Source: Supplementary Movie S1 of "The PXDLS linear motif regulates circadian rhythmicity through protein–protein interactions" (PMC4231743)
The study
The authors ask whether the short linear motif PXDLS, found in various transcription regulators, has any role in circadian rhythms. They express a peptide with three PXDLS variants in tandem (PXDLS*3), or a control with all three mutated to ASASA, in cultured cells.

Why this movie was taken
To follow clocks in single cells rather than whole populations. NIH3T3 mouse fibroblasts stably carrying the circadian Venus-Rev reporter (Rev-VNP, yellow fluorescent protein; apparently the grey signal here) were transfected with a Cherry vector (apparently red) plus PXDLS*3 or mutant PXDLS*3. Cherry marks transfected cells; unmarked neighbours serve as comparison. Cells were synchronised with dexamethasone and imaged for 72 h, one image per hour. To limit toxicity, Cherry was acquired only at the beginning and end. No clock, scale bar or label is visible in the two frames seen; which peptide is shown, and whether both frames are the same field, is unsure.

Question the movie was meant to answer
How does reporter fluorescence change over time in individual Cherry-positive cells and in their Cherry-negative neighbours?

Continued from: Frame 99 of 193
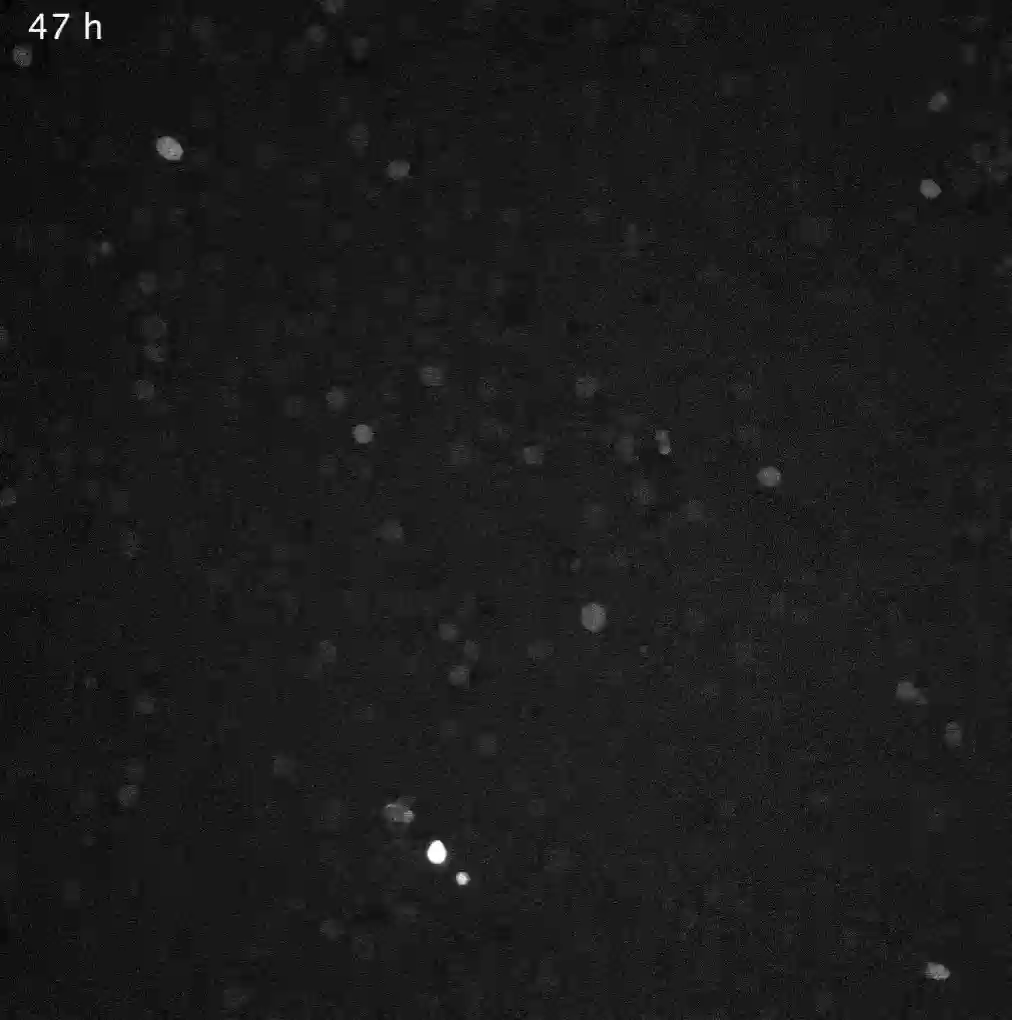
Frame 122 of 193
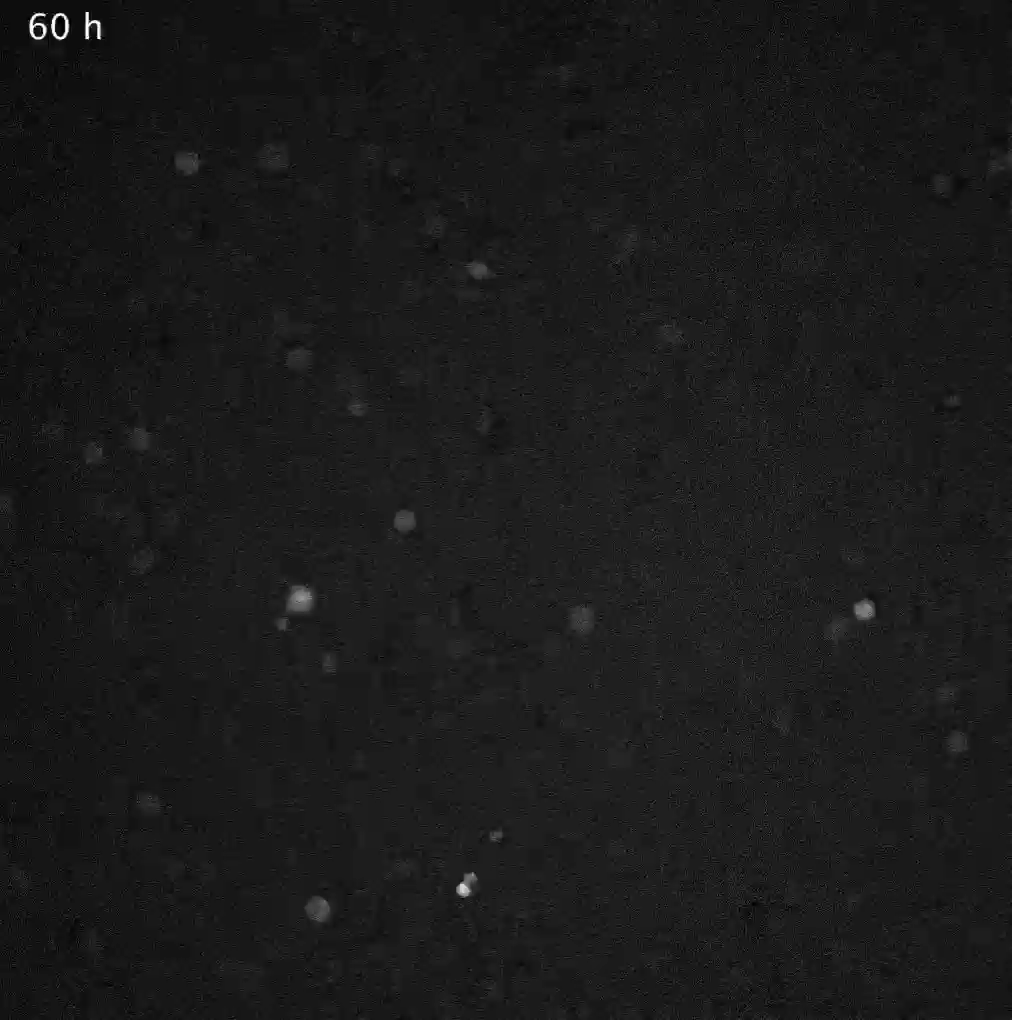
Most clocks have crested again and entered their third observed fall. Many faint Venus nuclei are clearest at about 49-51 h, then sink toward background by 58-60 h, as expected if PER-CRY again represses *Rev-erbα*. The previous high came at 23-27 h, so the roughly daily spacing persists.

Timing differs between cells. The bright upper-left nucleus crests at about 51-53 h and has lost more than half its signal by 57 h, while one at the lower left only starts to rise after 53 h and peaks at about 56-61 h. Such phase spread would weaken the shared rhythm, though bleaching and declining cell health could also lower this crest, which is about half the last one.

The saturated condensed body vanishes between 51 and 52 h, leaving small pieces. Lysis or detachment of a corpse fits this abrupt loss better than a clock-driven fall. Two other cells brighten as neighbours dim: one left of centre becomes an irregular mass with a small satellite, suggesting contraction or death, and one at right turns compact. Mitosis remains possible.

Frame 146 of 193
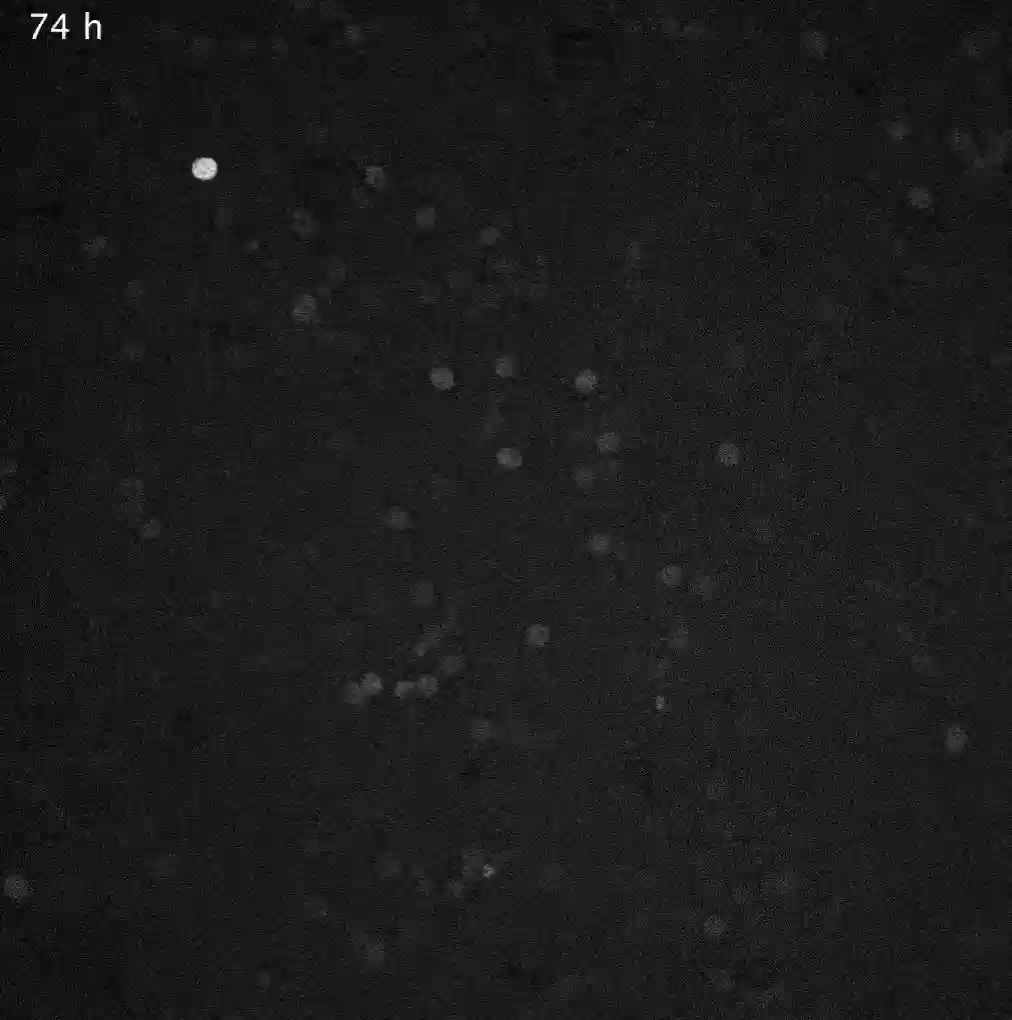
Most clocks have probably passed another trough and begun their third observed rise. Venus sinks across much of the layer until about 65-67 h, then scattered nuclei re-emerge from 68-69 h and strengthen by 72-74 h, especially around and above the centre. Earlier lows came at 15-19 h and about 37-43 h, so *Rev-erbα* drive still returns roughly daily. This renewed rise weakens bleaching or failing health as explanations for the last fall, although either could limit its height.

The upper-left nucleus dims to a low near 64 h, then climbs steadily about ninefold to become by far the brightest at 74 h. Its last crest was at 51-53 h, so a high-amplitude clock is likelier than sudden condensation. The lower-left nucleus that crested late, at 56-61 h, instead keeps dimming and stays low while others rise, as a later phase would predict.

The irregular mass left of centre contracts to a bright body by 65 h, then is lost by 67 h without clear daughters, favouring death. Below centre, paired bright bodies dwindle to specks, probably debris. Without Cherry, transfected cells still cannot be identified.

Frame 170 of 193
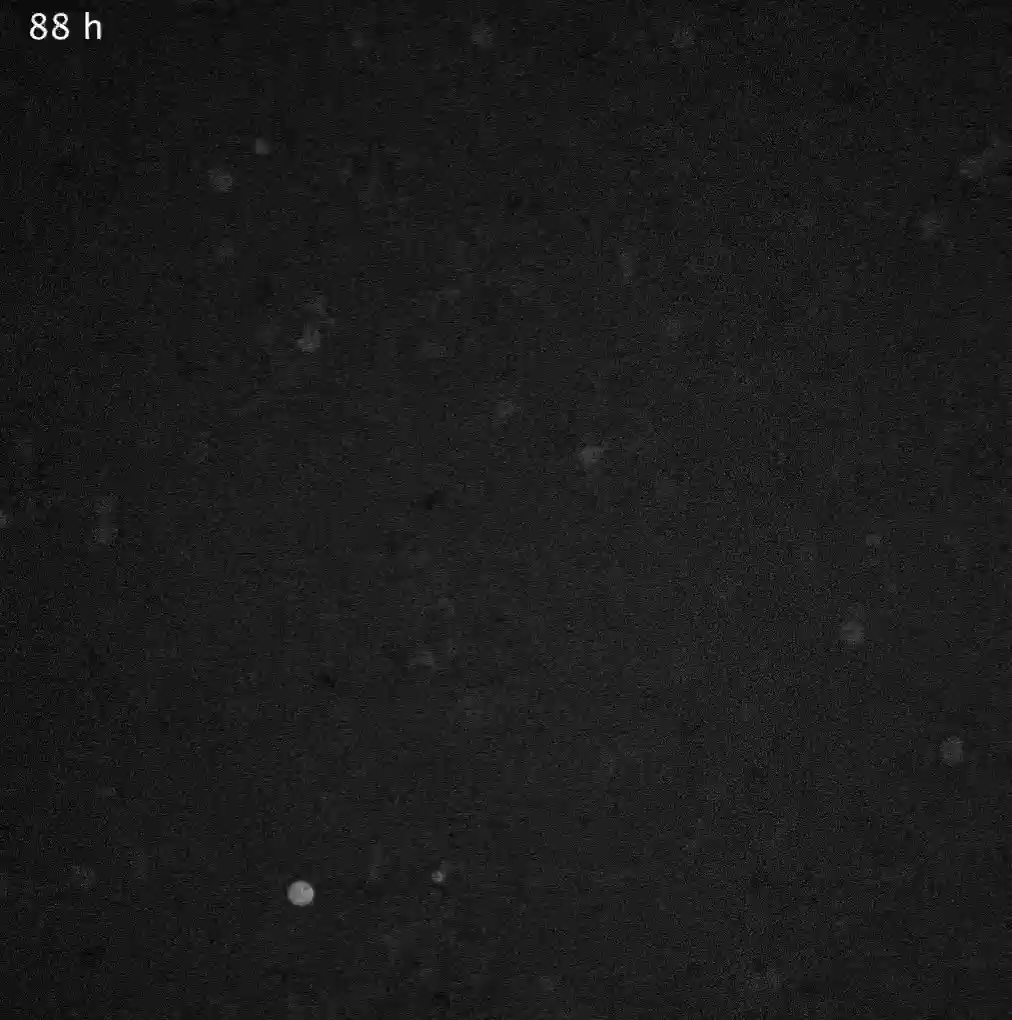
Most clocks have crested again and entered their fourth observed fall. Venus stays strong in many nuclei to about 76-78 h, thins from 79 h, and by 86-88 h most are near background, as expected if PER-CRY again represses *Rev-erbα* and the PEST tag clears older reporter. Earlier crests came at 23-27 h and 49-51 h, so the period remains close to a day.

The upper-left nucleus crests at 75-78 h, about 25 h after its last crest, then dims steadily while staying round and intact. That supports a high-amplitude clock over condensation or death.

Two lower-left nuclei run late. One peaks near 81 h and falls smoothly, still a round faint nucleus at 86-88 h, so a falling clock output explains it better than death or mitotic dilution. The other climbs from about 79 h to the brightest by 86-88 h as neighbours dim. It is the nucleus that crested late at 56-61 h, so it has completed a cycle of about 28 h and stayed out of step with the layer. Whether either carries the peptide cannot be known until Cherry is imaged again.

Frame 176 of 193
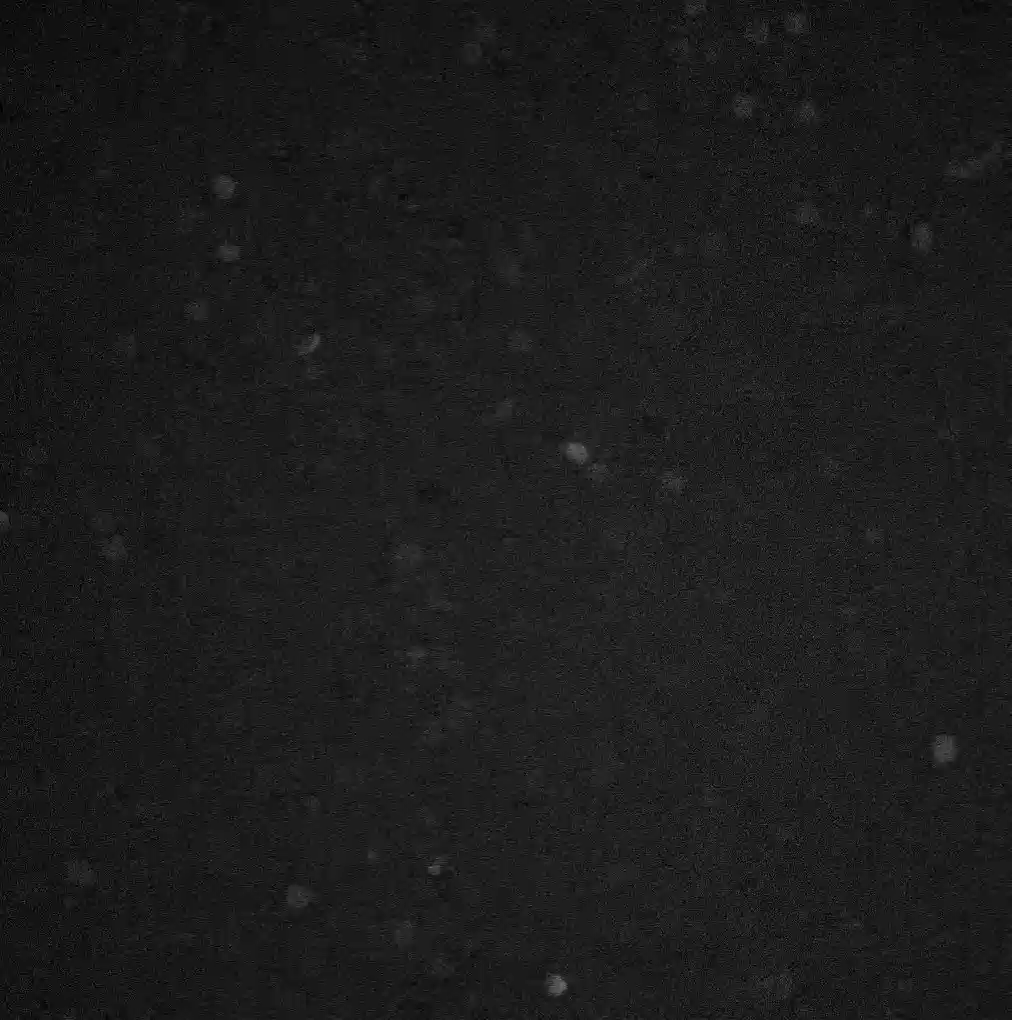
Many clocks have probably passed a fourth trough and begun another rise. Faint Venus nuclei re-emerge by 91 h, notably near the upper right and upper left and around the centre, where a nucleus brightens steadily beside a dimmer neighbour. This fits CLOCK-BMAL1 again driving *Rev-erbα*, about a day after the low at 65-67 h, though the rise is still small and close to background.

The late lower-left nucleus does the opposite. From its crest near 87 h it is still bright at 89 h, then falls about fourfold over the next three hours while remaining smooth and round, so contraction or death is now less likely. Falling transcription with rapid PEST-driven turnover could produce this, and its late phase agrees with a clock out of step with its neighbours. Another nucleus at the bottom climbs about sixfold from barely visible at 88 h. At right, one nucleus fades while another below it brightens, so phases have spread. The bright speck nearby barely changes, as debris would. This frame has no clock and still lacks Cherry, so transfected cells cannot yet be assigned.

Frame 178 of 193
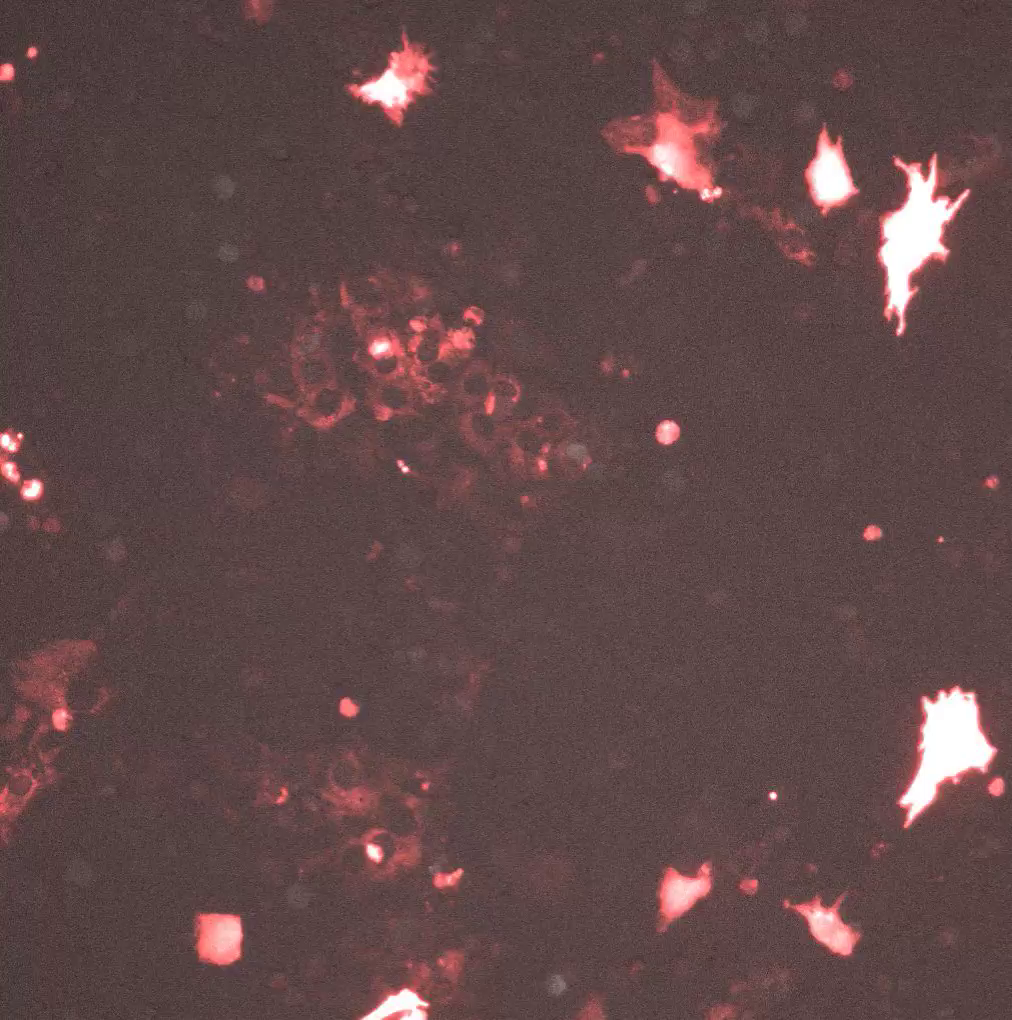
The Cherry image now gives the cells their identities, while Venus nuclei keep their places, so little or no clock time has passed. The late-running lower-left nucleus, the rising one at the bottom and the upper-left pair all lack detectable Cherry. Unmarked clocks therefore drift apart too, so a late phase alone does not indicate peptide, although plasmid diluted by division could go unseen.

Two saturated Cherry cells, at upper right and lower right, each contain a compact Venus nucleus that can be followed back through the preceding day and more. The lower-right nucleus was high at about 49-52 h and 73 h and low near 43, 66 and 86 h, in step with the unmarked layer, and is now rising again. The upper-right nucleus was bright at 41-48 h, then low near 64-66 h, modestly high at 72-76 h and low near 86 h. Strong transfection therefore does not by itself stop these clocks. Several other strong Cherry cells, including the spiky one at the top, had no clear nucleus, so their clocks may be at a low point, damped or not expressing the reporter.

Weaker Cherry surrounds dark nuclei in crowded patches with bright puncta, probably diluted daughters or neighbours holding engulfed debris. Cherry-filled spheres look like remains of dead cells.

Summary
NIH3T3 fibroblasts run individual clocks: CLOCK–BMAL1 activates *Rev-erbα*, then PER–CRY represses it. Nuclear Venus follows that output because the reporter is destabilised and nuclear-localised (PMC4299496). After dexamethasone, most visible cells fell and rose together. Venus was highest at the start, was already falling by 3–4 h, and reached a low at 15–19 h. It crested at 23–27 h, 49–51 h and about 73–76 h, with lows at 37–43 h, 62–67 h and 85–89 h, and began to recover by about 91 h. Crests about 24–25 h apart fit a circadian rhythm. Each crest was lower than the one before, which spreading phases, cell loss or partial bleaching could explain; repeated recovery, and nuclei that rose while the layer fell, make bleaching an unlikely sole cause.

The cells did not stay perfectly aligned. One unmarked upper-left nucleus crested near 26, 51 and 77 h, whereas a lower-left one crested at 56–61 h and again at 87 h, a cycle of about 28 h. The layer also kept dividing, and several cells fragmented, especially during the first 11 h. Mitotic dilution, reimport into daughters and death therefore put steps into single-cell traces that are not clock signals. In other NIH3T3 recordings division sets the next reporter peak about 5 h later and erodes dexamethasone synchrony (PMC4299496), so division may drive some of this spread.

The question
Partly. Venus rises and falls roughly daily in Cherry-negative cells, with phases that spread (frames 38, 56, 79, 99, 122, 146 and 170). Two strongly Cherry-positive cells at the end can be followed back. The lower-right nucleus was high near 49–52 and 73 h and low near 43, 66 and 86 h, in step with the layer; the upper-right one shows a dimmer cycle, with lows near 64–66 and 86 h. So at least some marked cells still cycle. Most early Cherry cells cannot be followed to the end because of movement, division and death. Several very bright nuclei within early Cherry cells stayed bright or rose as neighbours dimmed, then were lost (frames 26–56), and other Cherry cells showed little Venus at either end. Toxicity, saturation or uneven reporter expression could explain these. With the peptide unidentified, no PXDLS effect can be inferred.

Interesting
Early death seems concentrated among strong Cherry cells: bright Venus bodies within three of them fragment between 1 and 19 h, although the outer lower-left body that also died shows no clear Cherry. Transfection, Cherry overload or the peptide could be toxic. I am moderately confident of the association, not the cause. Caspase and DNA dyes, with empty-vector and mutant controls, would test it.

Some cells, apparently transfected, lose and regain nuclear Venus. A nucleus right of centre, under a weakly Cherry-marked cell at the start, rose through the layer's trough, spread into haze at 21 h, was compact at 22–23 h, spread again at 24–29 h and was one compact signal by 30–33 h, with roughly constant total Venus. Repeated nuclear rupture and repair, or mitotic slippage, could do this. A strongly marked cell near the centre lost nuclear Venus at 4 h and faded to a smear by 17 h without clear recovery. The movement between compartments is clear, its cause a guess; histone and nuclear-envelope markers with DNA-content measurement would separate them.

At the end, weak Cherry surrounds dark nuclei in crowded patches containing bright puncta, unlike the filled cells in frame 1. Surviving daughters may have diluted the plasmid and stored Cherry in lysosomes, or neighbours may have engulfed Cherry debris. The pattern is clear, its origin a guess. Continuous low-dose Cherry imaging, a lysosomal dye and co-culture with separately labelled, untransfected cells would distinguish these.

